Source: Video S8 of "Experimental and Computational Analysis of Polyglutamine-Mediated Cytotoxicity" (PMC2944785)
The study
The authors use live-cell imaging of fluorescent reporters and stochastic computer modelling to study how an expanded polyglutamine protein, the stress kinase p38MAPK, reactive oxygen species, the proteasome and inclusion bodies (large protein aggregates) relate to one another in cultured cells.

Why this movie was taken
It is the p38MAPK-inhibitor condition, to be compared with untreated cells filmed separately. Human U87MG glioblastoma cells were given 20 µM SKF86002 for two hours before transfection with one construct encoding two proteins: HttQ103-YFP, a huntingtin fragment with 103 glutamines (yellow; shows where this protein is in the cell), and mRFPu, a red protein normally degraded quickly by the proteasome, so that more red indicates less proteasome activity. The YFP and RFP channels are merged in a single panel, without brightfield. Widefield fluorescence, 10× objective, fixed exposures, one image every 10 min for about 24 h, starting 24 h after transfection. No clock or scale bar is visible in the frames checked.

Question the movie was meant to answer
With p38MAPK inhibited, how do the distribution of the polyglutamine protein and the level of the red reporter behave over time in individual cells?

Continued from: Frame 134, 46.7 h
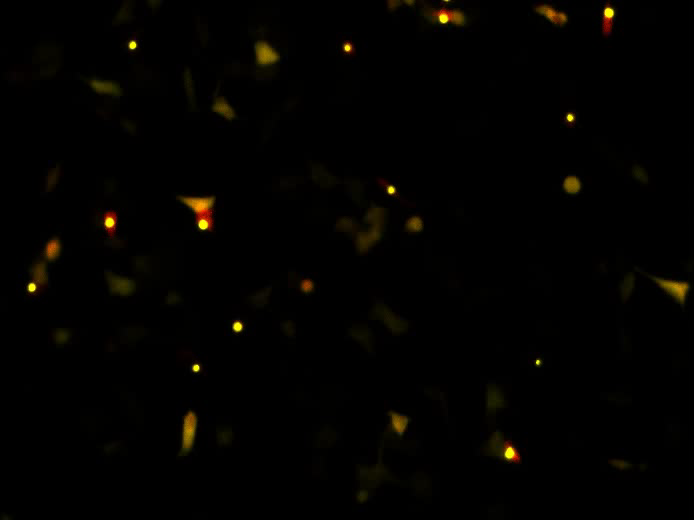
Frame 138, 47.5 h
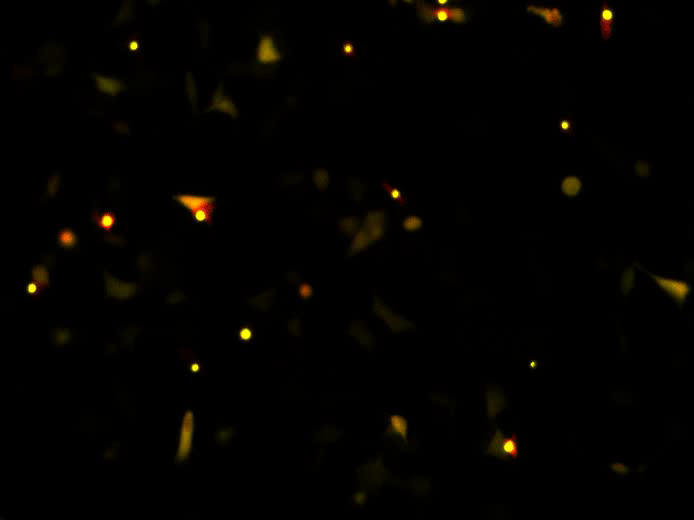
HttQ103-YFP nucleation stays paused: no diffuse cell gains a clear focus, and inclusions already in view persist. Cell remodelling dominates instead. In the joined pair, the converted cell shortens further and draws its inclusion close to its partner, whose HttQ103 remains diffuse after more than two hours of contact, again arguing against immediate spread between cells. Its mRFPu remains around the deposit. In another reporter-rich host, mRFPu gathers into a tighter halo around the inclusion, probably because the cell retracts; the brighter halo need not mean that proteasome activity has fallen further.

An oval, mRFPu-rich cell rounds up and moves away from its neighbour, still without an inclusion, consistent with migration or stress. The triangular cell withdraws its long process, while another cell extends several short arms, so retraction is not a population-wide collapse.

The nearly circular cell relaxes again, wider and dimmer by 46.9 h, and stays so to 47.5 h with nearly the same total YFP. This continues its cycle of tightening and relaxing and gives no sign of protein loss, although its health remains uncertain without a direct marker.

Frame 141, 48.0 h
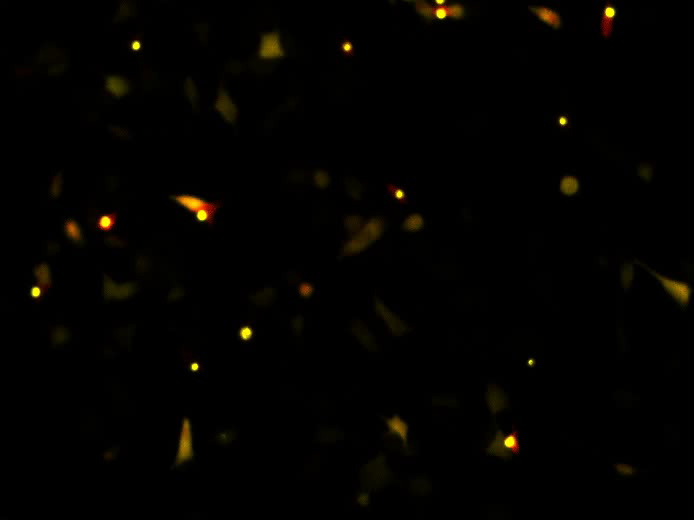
HttQ103-YFP probably begins to nucleate in a very dim cell beside the rod-shaped one, ending the pause. Its haze is uniform at 47.5 h, but a faint pinpoint appears at 47.6 h and stays in place through 48.0 h. The surrounding haze is still present, so capture has only begun. Like the dim spindle cell, this host suggests that even a small soluble pool can nucleate under p38 inhibition.

The oldest inclusion, which has widened since 46.7 h, looks lumpy at 48.0 h. Continued growth could enlarge it, but lifting out of focus as its host moves could do the same. The crescent-shaped cell's cluster stays compact and rounded, with strong mRFPu along one side.

The mRFPu-rich cell that had rounded lengthens into an oval and moves by 47.6 h, favouring motility over irreversible stress. In the joined pair, the unconverted partner narrows but keeps its HttQ103 diffuse, nearly three hours after its neighbour aggregated, while mRFPu persists around that neighbour's inclusion. The nearly circular cell tightens once more at 47.8 h, 1.4 h after its last contraction. After a day, inhibited cells still differ widely: some hold inclusions with uncleared reporter, while others remain diffuse and motile.

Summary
These glioblastoma cells convert a dispersed, aggregation-prone huntingtin fragment into inclusion bodies, each cell at its own time. At 24.0 h HttQ103-YFP is diffuse; one bright body cut off by the field edge is ambiguous. Conversions begin at about 26 h and continue in bursts separated by pauses. By 35.5 h five large deposits and a pinpoint are present; the small speck beside a reporter-rich cell is the drifting, ring-like fragment followed earlier. By 48.0 h there are at least 14 compact deposits, some carried into view, and one faint new focus. A long wait followed by rapid capture fits rare nucleation and then fast growth that drains the soluble pool.

mRFPu, low in most cells at first, rises in a subset, often before aggregation, consistent with falling proteasome clearance. It largely stays outside the inclusions. Other cells remain diffuse and motile throughout. I saw no unambiguous death, although cells stripped of soluble YFP are hard to judge.

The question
With the inhibitor present, HttQ103 still moves from dispersed to one dominant inclusion in many cells, but not all (24.0, 35.5, 45.3 and 48.0 h). The behaviour of mRFPu is less certain. In the first strongly reporter-rich cell to convert, red rises relative to YFP over the six hours before its inclusion forms at 35.8 h, but both signals climb, so expression contributes. mRFPu then persists around several inclusions (40.8–48.0 h) with no prompt recovery of clearance, while four of the first five hosts to convert split: two keep rising, and the two oldest inclusions stay almost free of it. YFP removal can also unmask existing mRFPu.

In the untreated movie some cells already hold deposits at 24 h, about 50 deposits are present at 48 h, many with mRFPu, and few cells stay diffuse. That fits less aggregation and less reporter build-up with the inhibitor. But the untreated field starts with about twice as many detectable cells, roughly twice as bright, so lower expression could explain much of the difference. One field of each, with no measure of p38 activity, cannot settle it or show an effect on survival.

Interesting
First, capture takes from under half an hour to nearly three hours, and dim cells can nucleate before bright ones. In yeast, inclusions form over a wide range of concentrations above a threshold, and growth rises with concentration and inclusion surface (PMC8368079); hidden oligomers or chaperone levels may add to this here. I am confident of the variation, not its cause. Faster confocal imaging with an oligomer-sensitive FRET reporter could test it.

Second, the initially lobed cluster roughly doubles its bright area between 35.5 and 48.0 h and becomes nearly round, while mRFPu beside it climbs from a faint fringe to a bright crescent. Another early inclusion, in the larger of two touching cells, barely grows and its host gains almost no mRFPu. Perhaps only some hosts keep making protein, and clearance keeps declining there. I am fairly sure of the difference, since brightness can exaggerate size. A photoconvertible degron chase and FRAP could separate synthesis, degradation and packing.

Third, the nearly circular cell repeatedly tightens and relaxes, most regularly about every 1.3 to 1.4 h from 42.4 to 47.8 h, with nearly constant total YFP and no inclusion. A brightfield film of the same field shows it within the outline of a large flat cell, beside what is probably that cell's nucleus. It may be a live cell lying over or engulfed by its neighbour; such cell-in-cell structures are common in cancers (PMC10787830). I am confident of the pulses, much less of the cause. Confocal sections with a membrane dye would show whether it is enclosed.

